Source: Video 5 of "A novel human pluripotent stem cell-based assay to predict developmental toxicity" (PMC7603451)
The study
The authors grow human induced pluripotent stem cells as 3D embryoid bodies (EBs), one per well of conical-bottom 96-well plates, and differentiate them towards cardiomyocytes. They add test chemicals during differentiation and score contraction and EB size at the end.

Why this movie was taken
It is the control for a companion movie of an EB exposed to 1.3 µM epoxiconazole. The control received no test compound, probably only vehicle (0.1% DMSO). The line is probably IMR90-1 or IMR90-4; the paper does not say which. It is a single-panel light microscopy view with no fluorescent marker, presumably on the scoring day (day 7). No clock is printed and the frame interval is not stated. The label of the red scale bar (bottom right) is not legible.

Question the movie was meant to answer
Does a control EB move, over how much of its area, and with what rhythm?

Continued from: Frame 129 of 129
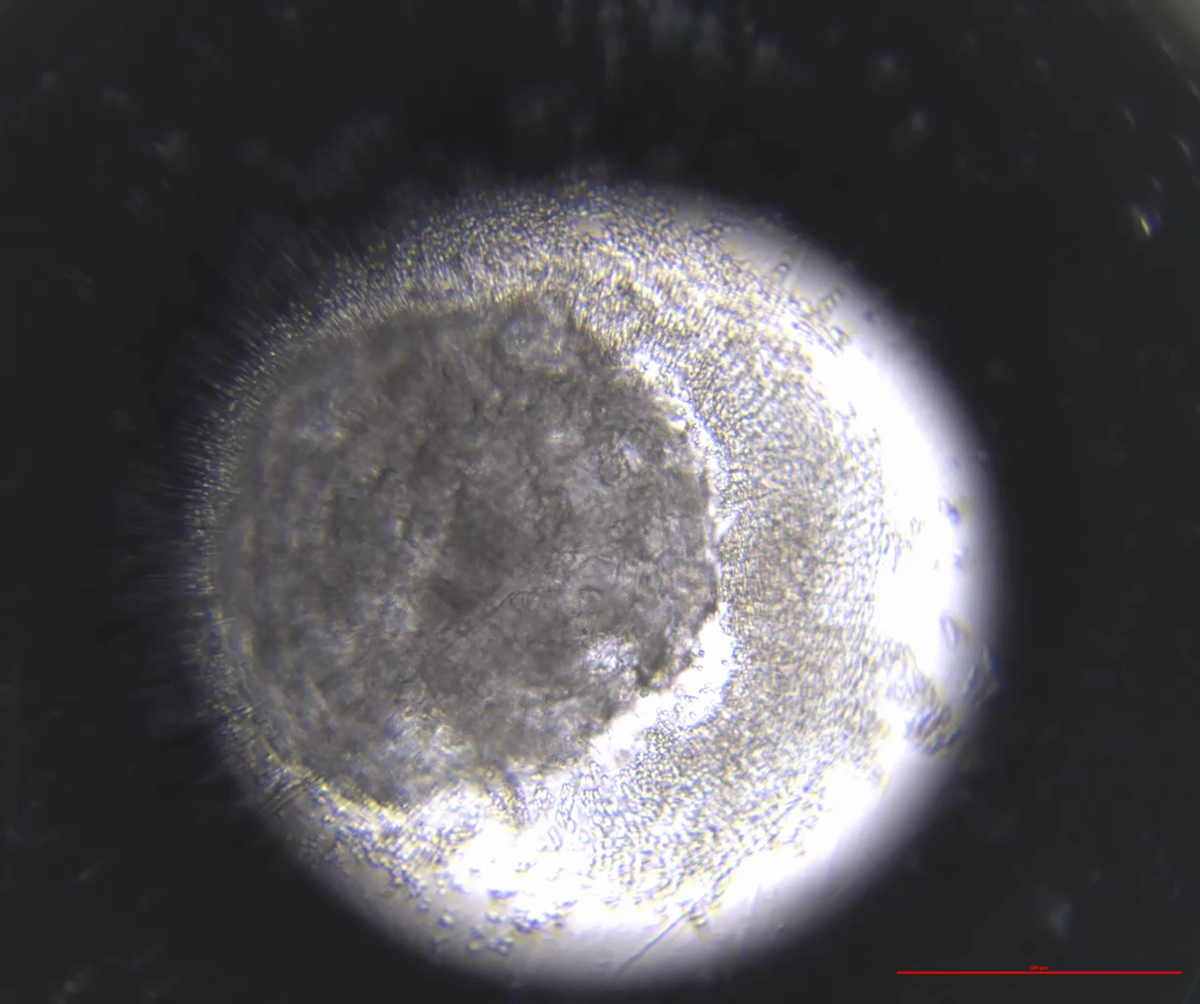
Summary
The embryoid body is a compact aggregate of human cells that probably contains immature, electrically coupled cardiomyocytes among passive tissue. In such cells generally, spontaneous depolarisation releases calcium, sarcomeres shorten, and neighbours are dragged along; this unlabelled movie shows only the mechanical result. The recording opens on the last recoil of a beat that began before it. Further beats start near frames 27, 60, 101 and 127. The first three peak near frames 30, 63 and 105 and have mostly recoiled by about frames 36, 69 and 111; the fourth is still rising at frame 129. Each starts near the upper free margin, where tissue draws together while neighbouring margin and the cleft are dragged toward it or bulge outward. One to two frames later the middle of the margin and the lower tissue reverse and pull inward, and the well-wall side joins. Between beats the tissue is still and returns to the same shape, which suggests elastic recovery and not lasting rearrangement.

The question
The control embryoid body does move. At peak, close to nine-tenths of its visible area is displaced, in both the open-side and well-wall halves, although by less than about one per cent of the body's width. That would fit the full-beat score used in a later description of this assay, where over 90% of vehicle controls must beat fully on day 7 (PMC10944425). It does not measure muscle area, because passive cells are dragged along. Onsets are separated by about 32 (inferred from the opening recoil), 33, 42 and 26 frames, with no beat hidden between them, so the rhythm is irregular. Too few beats and no stated frame interval leave the rate unknown.

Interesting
The twitch is far more constant than the wait: the three peaks agree within about one per cent, while waits range from 26 to 42 frames. The two unequal last waits add up to about two ordinary ones, so the pacemaker may have kept time while one beat reached the tissue late; with one example this may be chance. Another beating body in this series, whose treatment is not identified here, also spaces its beats unevenly, sometimes in close pairs. Confidence is high for the observation, low for the cause. Longer, timed calcium or voltage recordings would test it.

Movement begins in the same region each time and reaches the wall side last. This could be excitation travelling from a local pacemaker, or drag through tissue of uneven stiffness. Confidence is high for the order, low for the cause. Fast calcium imaging of the same body would separate them.

The largest excursion at peak is in the lower tissue beside the well wall, with another strong region along the free margin, so the wall does not immobilise that side. Whether these sites hold most of the muscle or are merely compliant is unknown; troponin T staining after filming would tell. Granules next to the margin also shift slightly with each beat, perhaps because matrix or debris is tugged, or because moving tissue bends the light. Confidence is moderate for the movement, low for its meaning.

